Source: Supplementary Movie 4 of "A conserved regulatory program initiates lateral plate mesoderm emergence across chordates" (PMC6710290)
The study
The authors ask how the lateral plate mesoderm (LPM), the source of heart, blood, vessel and kidney progenitors among others, first arises. They use reporters built from the regulatory region of the zebrafish gene draculin (drl), known from earlier work to label the LPM.

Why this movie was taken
To follow drl reporter cells relative to endoderm in one living double-transgenic zebrafish embryo. drl:mCherry (magenta) reports drl regulatory activity; sox17:EGFP (green) is the endoderm reporter. Any cells positive for both during gastrulation and early somitogenesis are coloured blue. Single panel: panoramic light-sheet (SPIM) time lapse, with the spherical embryo flattened into a 2D Mercator map, like a world map, so shapes can be stretched near the edges. From somitogenesis onwards anterior is left, posterior right. Printed labels give the phase and the age, 6 to 16 hours post fertilization (hpf); the legend gives 50% epiboly to 16 somites. The methods state one stack every 2 min. No scale bar.

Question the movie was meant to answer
Where and when is each reporter seen, and how do the two domains relate in space over time?

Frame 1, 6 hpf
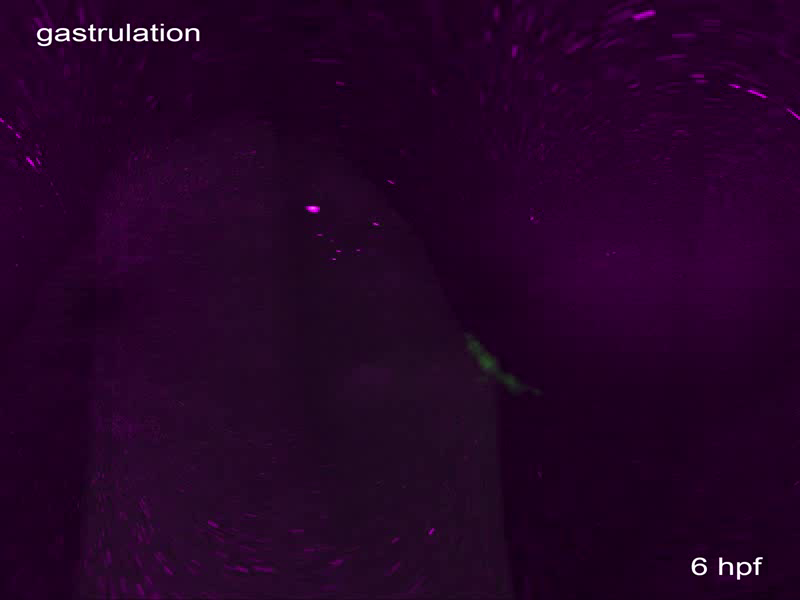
The embryo is at the onset of gastrulation and neither reporter yet marks out a germ layer. A cap of blastoderm is spreading over the yolk by epiboly. From other work, Nodal signalling at its margin induces mesoderm and endoderm progenitors, which share this zone and then internalise. Endoderm cells switch on sox17 and scatter as single cells beneath the mesoderm, while BMP and other margin signals help pattern ventrolateral mesoderm, including future LPM. Cells later converge dorsally and extend along the body axis. With drl:mCherry and sox17:EGFP in one embryo, the experiment can test whether drl activity begins only in mesoderm or also in cells that become endoderm. Fluorescent proteins need time to mature and they persist, so signal lags behind promoter activity and can outlast it.

Only one compact cluster is clearly sox17:EGFP-positive, at the edge of a faint arch-shaped haze. The arch's sloping upper edge is probably the blastoderm margin, but its straight sides are seams between camera views, so the haze does not outline the whole blastoderm. The tight grouping at the margin suggests dorsal forerunner cells, which lead the dorsal margin without involuting (PMC4958335) and later build Kupffer's vesicle; if so, it marks the dorsal side. No coherent drl:mCherry domain is evident: the haze and sharp specks look like yolk background and particles. No double-positive cells are distinguishable.

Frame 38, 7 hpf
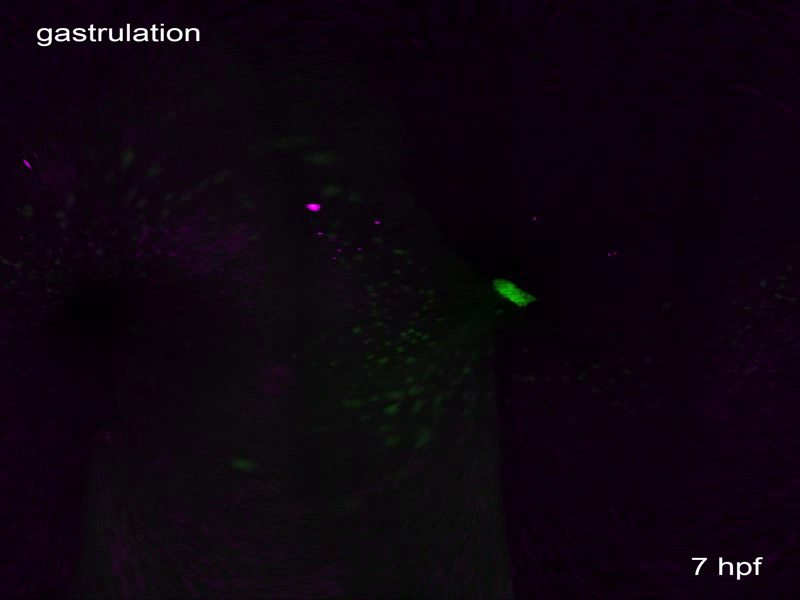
Endoderm has now become visible as a dispersed population, and drl:mCherry activity is emerging away from the forerunners. The sox17:EGFP cells appear first close to the bright cluster, then increase and spread outward, with weaker cells later showing up farther round the embryo. Both dispersal and new reporter onset probably contribute. Earlier onset near the cluster fits strong dorsal Nodal signalling, and in other work early endoderm cells spread singly over the yolk in a random walk (PMC5450312).

The original cluster instead brightens and rounds up from a ragged strand into a compact body, strengthening its identification as dorsal forerunner cells.

Roughly opposite this cluster, drl:mCherry forms a grainy patch of cells, probably ventrolateral margin mesoderm including LPM progenitors. A fainter patch appears at the far side edge of the map. Because the map wraps the whole sphere, the two patches are neighbours and probably parts of one belt. Their grain becomes stronger while the general background fades, so they are not just haze. Endoderm cells lie among and beyond them, so the domains already interleave. Some look pale, hinting at shared drl activity, but with signals this weak, background or overlapping layers could produce the same mixture.

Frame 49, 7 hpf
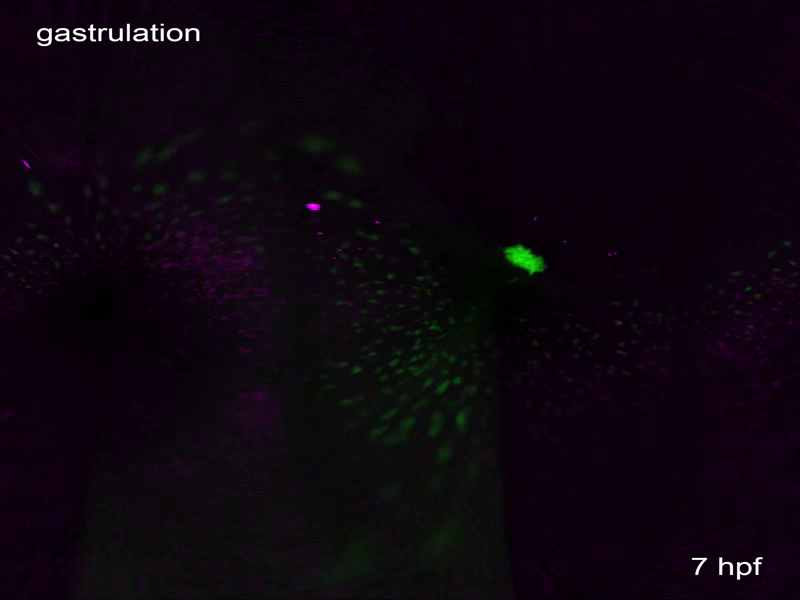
Endoderm is spreading away from the margin while the dorsal forerunner cluster moves the other way, so the two sox17:EGFP populations are separating. The cluster stays compact and shifts steadily, by about 15° around the embryo in 22 min, as expected if forerunners lead the margin toward the vegetal pole (PMC4958335). The endoderm cells nearby fan out as separate cells, and a few endoderm cells far ahead of the fan drift out of view, probably toward the animal pole; the map's stretching there exaggerates their size and speed.

Endoderm cells also become brighter and more numerous, and a once sparse trail beyond the cluster fills into a band reaching round the embryo. Many appear in place, suggesting that reporter protein is accumulating in cells already specified, alongside migration and perhaps division.

drl:mCherry strengthens in both of its faint patches. Read across the map's side edges, where the sphere joins up, they form one belt on the side away from the forerunners, so this is probably a continuous ventral and ventrolateral domain instead of two separate flanks. Endoderm runs through it, so the domains overlap in area. Pale cells there keep co-expression possible, but layered cells or background could still explain them.

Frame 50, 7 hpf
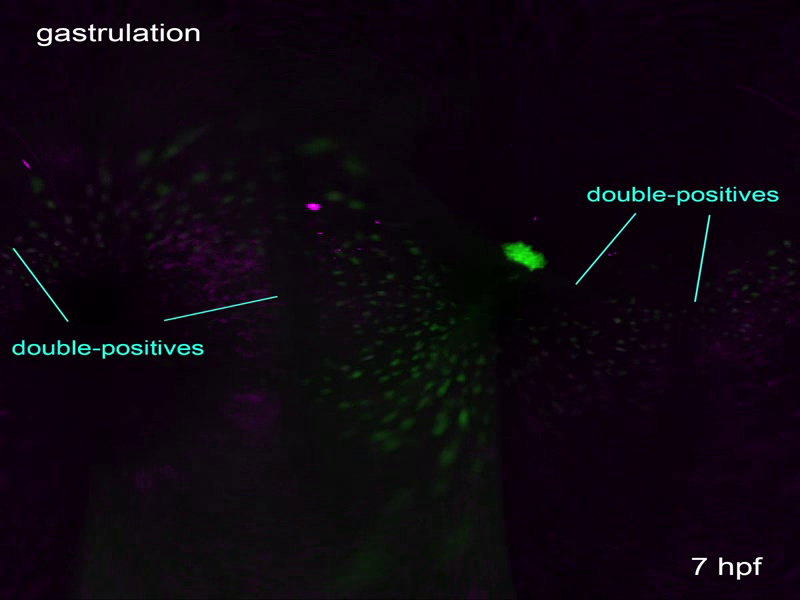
The embryo itself has not visibly changed: the dorsal forerunner cluster, the scattered endoderm and the drl:mCherry belt keep their positions and brightness. What is new is the authors' labels, which point to double-positive cells in two places on the map that adjoin across its side edges, away from the densest endoderm. This supports reading the pale cells noted earlier as endoderm cells with drl activity, although at this signal level the movie alone cannot exclude layered cells.

The pattern suggests three states. The forerunner cluster and much of the dense endoderm fan next to it look sox17:EGFP-only. Grainy cells in the drl belt look drl:mCherry-only, so are probably mesoderm. Scattered cells within and beside the belt appear to carry both. One likely explanation is that marginal mesendoderm progenitors, exposed to both Nodal and ventrolateral BMP, activate drl before or while committing to endoderm; in other work sustained Nodal sets up a state from which cells can become either endoderm or mesoderm (PMC7615190). Lasting mCherry could also record earlier activity, so double signal does not prove that both genes' control regions are active now.

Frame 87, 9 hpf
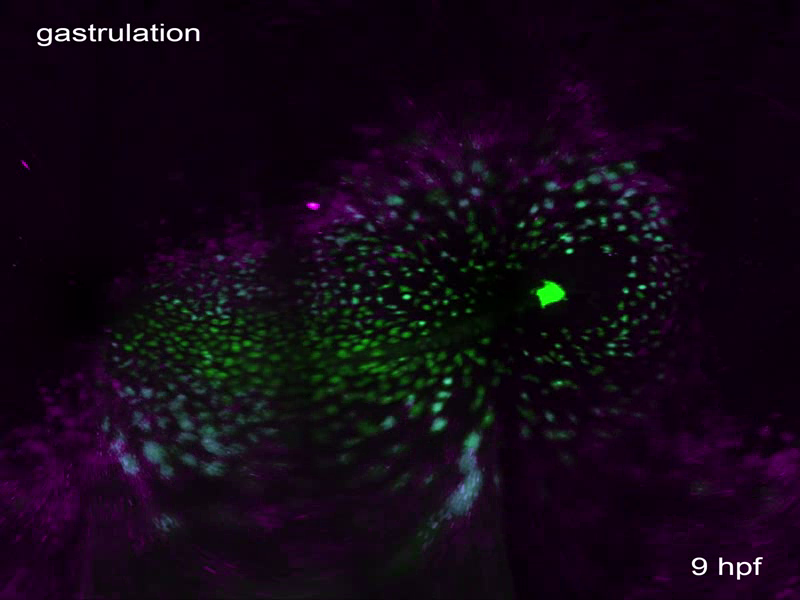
Endoderm has become a sheet of separate cells, organised by drl history. A broad central band extending from the forerunner cluster along the presumptive dorsal side is mostly sox17:EGFP-only, while double-positive cells line both flanks and the arc beyond the cluster. drl:mCherry-only cells, probably mesoderm including LPM progenitors, lie outside them. By 8 hpf these cells form a ring, continuous across the map's side edges, around a large area with neither reporter, probably ventral tissue without mesendoderm. The two flanks are therefore one domain joined on the ventral side, which fits drl activity being favoured away from the dorsal side, where BMP is known to be low.

Both reporters brighten progressively. The authors' double-positive colouring also switches on abruptly late in the 7 hpf period and tints even faint blastoderm background, so the clearer double-positive cells are partly a display effect; layering and persistent mCherry both remain possible.

The forerunner cluster enlarges, then looks smaller and smoother as the whole pattern swings by roughly 35° within about 12 min while stray specks stay fixed. The embryo probably turned, so this displacement is not all migration and the cluster's shrinkage is weak evidence for tightening. It borders an endoderm-poor gap, perhaps the closing blastopore.

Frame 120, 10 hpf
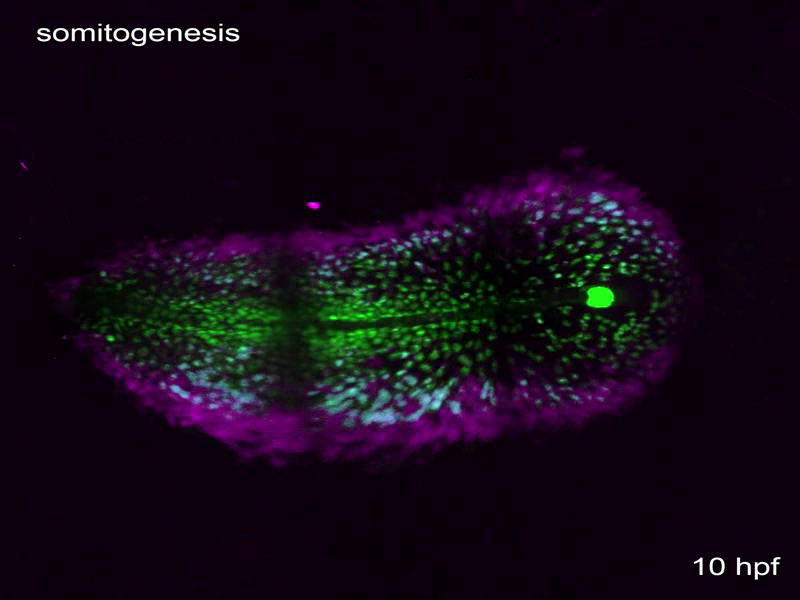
Convergence is now drawing both germ layers toward the dorsal midline, turning a broad sheet into a narrow embryonic axis. The drl:mCherry-only ring draws in with it and becomes a compact, continuous rim around the endoderm. The far flank stays diffuse at first, then gathers quickly inward; map stretching exaggerates its travel, and embryo turning may add to the asymmetry. This rim is probably the emerging LPM, brightened by both cell crowding and mCherry accumulation.

The endoderm keeps its order while compacting: sox17:EGFP-only cells line the midline and double-positive cells stay lateral, just inside the rim. Cells therefore seem to converge largely without mixing, preserving their ventrolateral history. A signal-poor stripe sharpens along the midline, probably beneath the notochord; the fixed dark crossband is likely an imaging shadow.

The forerunner cluster moves posteriorly by about 22° and rounds up, as expected before Kupffer's vesicle opens, though no lumen is visible. Endoderm closes around it, supporting the earlier suggestion of a closing blastopore.

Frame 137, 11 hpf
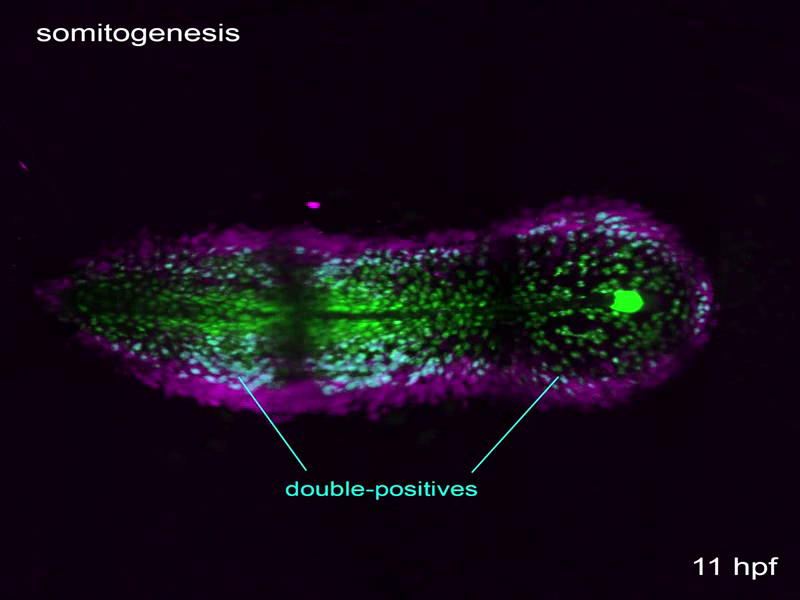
Convergence and extension continue together: the germ layers narrow toward the midline while the axis lengthens, most clearly at the tailbud. The flank that lagged before covers most of the distance and the midline straightens, so the two sides now nearly match, although embryo turning may contribute. Lateral double-positive cells, earlier stretched toward the midline, become rounder and more tightly packed, as expected if their inward migration is slowing.

The three territories hold their order. sox17:EGFP-only endoderm stays medial, double-positive cells flank it (the authors now mark them both anteriorly and beside the tailbud), and the drl:mCherry-only rim, probably LPM, condenses into narrower bands joined around the tail. Double-positive cells also emerge late along this posterior edge, either carried in from the ventral side or only now bright enough to score.

The forerunner cluster advances with the tailbud and becomes broader and more angular, which may reflect rearrangement toward Kupffer's vesicle; no lumen is visible yet.

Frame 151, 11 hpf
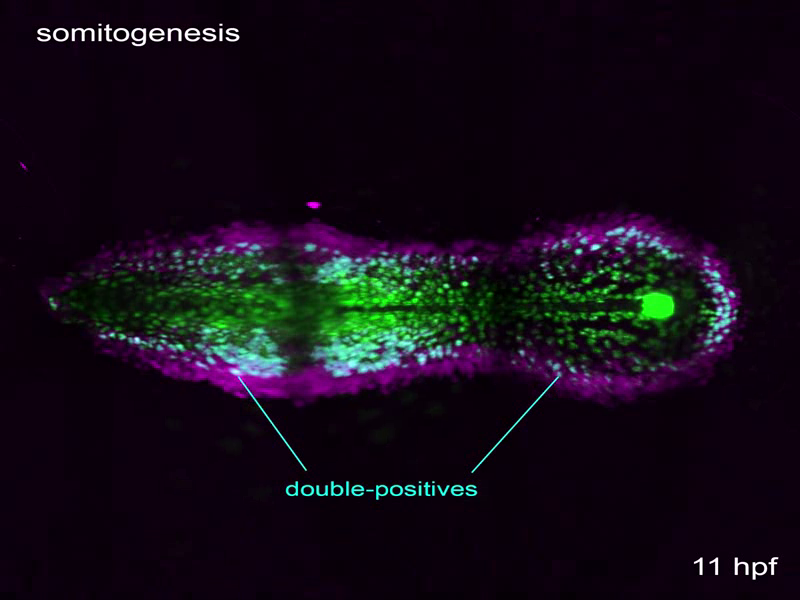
The axis is now elongating mainly at its posterior end: the tailbud and forerunner cluster move backward, the cluster by about 13° in half an hour, while the head end stays nearly in place. Just ahead of the cluster, loosely scattered sox17:EGFP-only cells are drawn into lengthwise rows on either side of the signal-poor midline stripe, which lengthens behind the cluster. Convergence and extension of the overlying notochord and flanking mesoderm probably carry or channel these cells, though their own migration may contribute.

Double-positive cells fill in most clearly around the tail, where a few cells become a dense, bright crescent just inside the drl:mCherry-only rim. Inward movement from the ventral side and reporter accumulation could both explain this, but the authors' colouring also brightens every cell it scores, so brightness alone is weak evidence of rising expression. Further forward, the flanks narrow modestly and double-positive cells pack tighter, keeping their lateral place, with a few now distinct at the head tip.

The forerunner cluster rounds up again, so its earlier angular outline was transient and weak evidence for vesicle formation; no lumen is visible.

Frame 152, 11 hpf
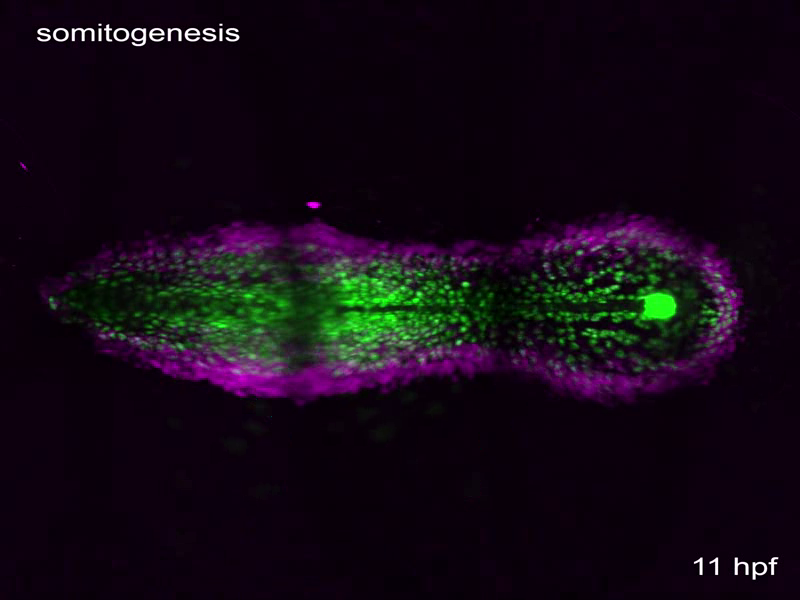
The tissues barely changed over this interval, and double-positive cells have not lost drl activity. Lateral endoderm cells keep their places just inside the LPM rim, and the forerunner cluster shifts only slightly tailward. What ends, everywhere at once, is the authors' colouring of cells carrying both reporters.

Without it, many lateral and tail-edge cells still look pale or mixed, so some overlap remains visible, though less distinctly than the marking implied: it had about doubled the apparent sox17:EGFP signal of the cells it covered. Their drl:mCherry looks much weaker than in the rim, and their sox17:EGFP is often dimmer than in medial endoderm. Cells that used drl briefly before settling as endoderm would probably look like this, diluting lasting mCherry while the LPM keeps making it; continued low drl activity, or overlap with rim mesoderm, would look similar.

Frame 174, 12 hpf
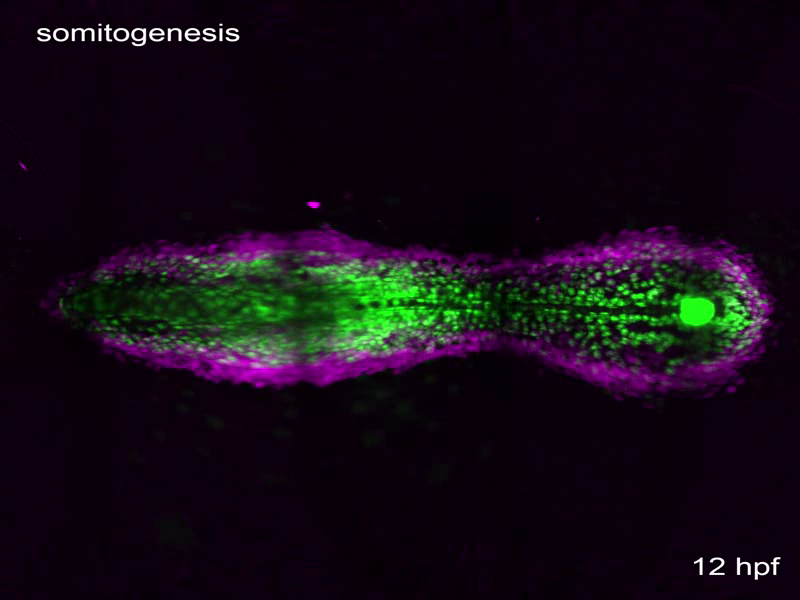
The embryo is still converging and extending, and sox17:EGFP-positive cells are gathering behind the forerunner cluster. The cluster moves about 17° tailward in 44 min, slightly faster than the tail's outer edge, so the gap between them shrinks. The cells filling it become denser and brighter for sox17:EGFP; because the double-positive colouring had already ended, this gain is not a labelling effect. Crowding, inward movement and reporter accumulation probably all contribute. The cells nearest the cluster carry little drl:mCherry compared with the rim. They may be endoderm, but in other embryos a sox17:GFP-positive group just behind Kupffer's vesicle mostly forms tail somites (PMC9869157), so the reporter alone does not settle their fate.

Ahead of the cluster, the lengthwise rows lose their wide gaps and merge into a more even sheet, while the midline stripe thins to a narrow line. This fits endoderm knitting together toward the midline as the axis narrows, especially at the trunk's waist. Anteriorly, lateral endoderm packs into dense strips just inside the LPM rim, and the rim moves inward with it without mixing visibly. Pale cells persist at this border and around the tail.

The cluster becomes rounder, but shows no lumen; its saturated signal could hide a small one.

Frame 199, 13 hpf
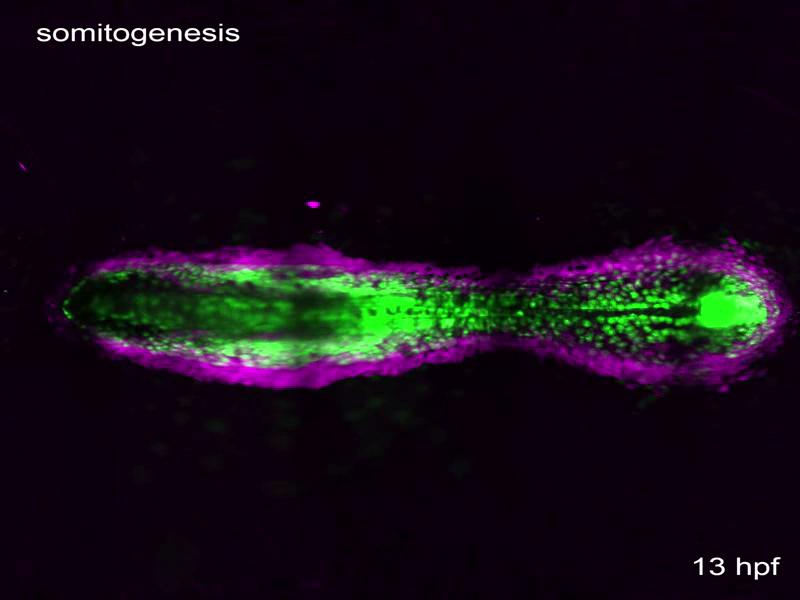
Sox17:EGFP-positive cells close the gap behind the forerunner cluster, joining it into one bright posterior mass as the tailbud advances. Separate cells first crowd behind the cluster, then become indistinguishable, while its front edge stays sharp. That order favours cells packing in from behind over the cluster simply swelling, although brightening reporter signal adds to the fusion. drl:mCherry increases over this rear part while the forerunners in front stay nearly free of it, so the mass still has two compartments. Double-positive cells or overlapping rim mesoderm could give the rear its mCherry. Its place and timing match the cluster behind Kupffer's vesicle that supplies tail somites in other embryos (PMC9869157), so it may be tailbud mesoderm instead of endoderm. Kupffer's vesicle has usually formed by this stage, but saturation could hide its lumen here.

Just ahead, endoderm tightens into two nearly continuous rows flanking the midline stripe. At the trunk it becomes confluent, probably as gut-forming cells consolidate by convergence. In the head, lateral strips brighten while the centre dims, perhaps reflecting pharyngeal endoderm assembling laterally; scattering by the thickening brain could also darken the centre. The LPM rim narrows modestly and remains outside the endoderm, without visible large-scale mixing.

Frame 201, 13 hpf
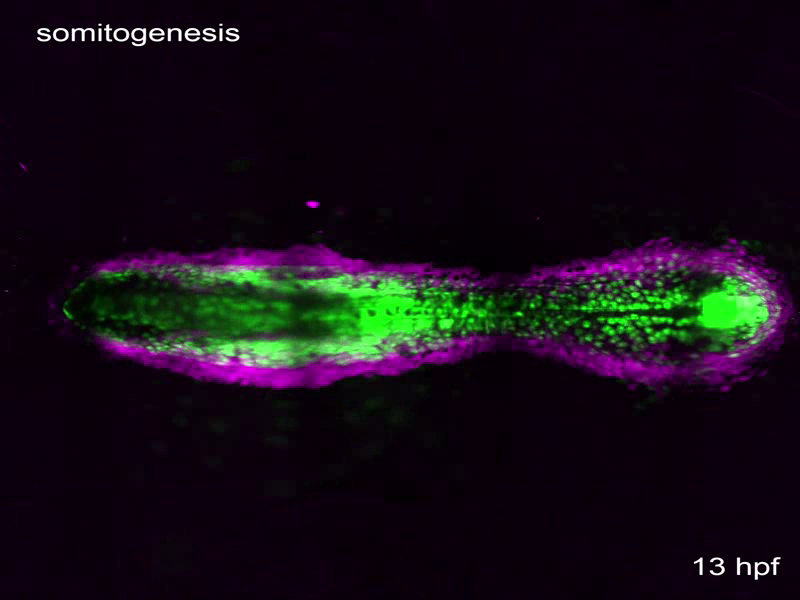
The embryo barely changes over these few minutes. The tailbud and forerunner mass creep slightly tailward, and the LPM rim and endoderm keep their places. The drl:mCherry signal drops out for a single time point and returns with the same pattern. Stable mCherry cannot disappear and re-form that fast, so this is a lost channel, not a change in drl activity.

The lapse does expose sox17:EGFP alone. Along the head and trunk it stops sharply at the inner edge of the rim, confirming that most rim cells are drl-only, as expected for LPM. Pale lateral cells there are strongly sox17:EGFP-positive, so they are no longer clearly dimmer than medial endoderm, as many seemed at 11 hpf. Around the tail, scattered sox17:EGFP cells reach into the rim's territory, so the domains interleave more there. The pale patch behind the forerunners reflects added mCherry, from either double-positive cells or overlying mesoderm.

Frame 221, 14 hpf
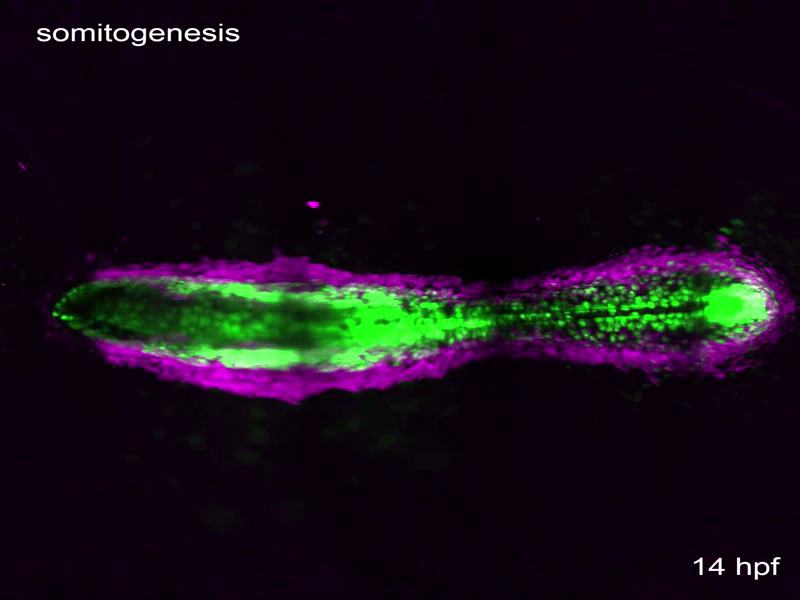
Endoderm is condensing toward the midline along most of the axis, while the anterior LPM broadens instead of following it inward. At the trunk, separate sox17:EGFP cells join into a confluent, tapering mass that reaches progressively farther tailward, probably the gut primordium consolidating; rising reporter signal may exaggerate the fusion. Ahead of the forerunner mass, endoderm rows and the LPM rim narrow together, so convergence continues there.

In the head, the lateral endoderm strips become smoother and brighter, supporting pharyngeal endoderm assembling laterally. The neighbouring drl:mCherry rim thickens outward, mainly on one flank, without obvious mixing. LPM cells may be accumulating or spreading over the yolk, but embryo tilt and map stretching could contribute, and the pointed bulges coincide with the fixed shadow.

The tailbud barely advances, while the head tip extends slightly. The forerunner mass becomes paler around its rear, perhaps through overlying rim mesoderm or double-positive cells; no lumen is visible.

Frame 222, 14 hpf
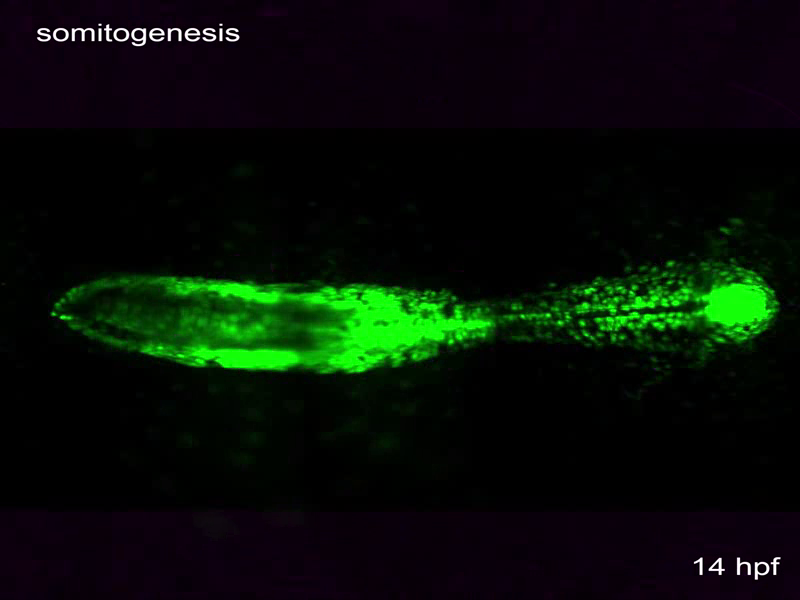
The embryo shows no clear morphological change: the LPM's drl:mCherry signal disappears, but the endoderm and forerunner mass keep their positions and shape. Stable mCherry would not vanish from all cells together, and here it drops out even as background in a straight-edged band across the embryo. As at 13 hpf, this is a missing channel, not the LPM switching off drl.

With sox17:EGFP alone, head and trunk endoderm still ends sharply at the rim's former inner edge, so the thickened anterior rim remains mostly drl-only, as expected for LPM. The pale lateral cells and the rear of the forerunner mass are strongly sox17:EGFP-positive, so their paleness came from added mCherry, within the same cells or in overlying mesoderm. Around the tail, separate sox17:EGFP cells again extend into the rim's territory, so interleaving persists there, although layering or co-expression could explain it. The forerunner mass stays saturated, so a lumen can be neither seen nor excluded.

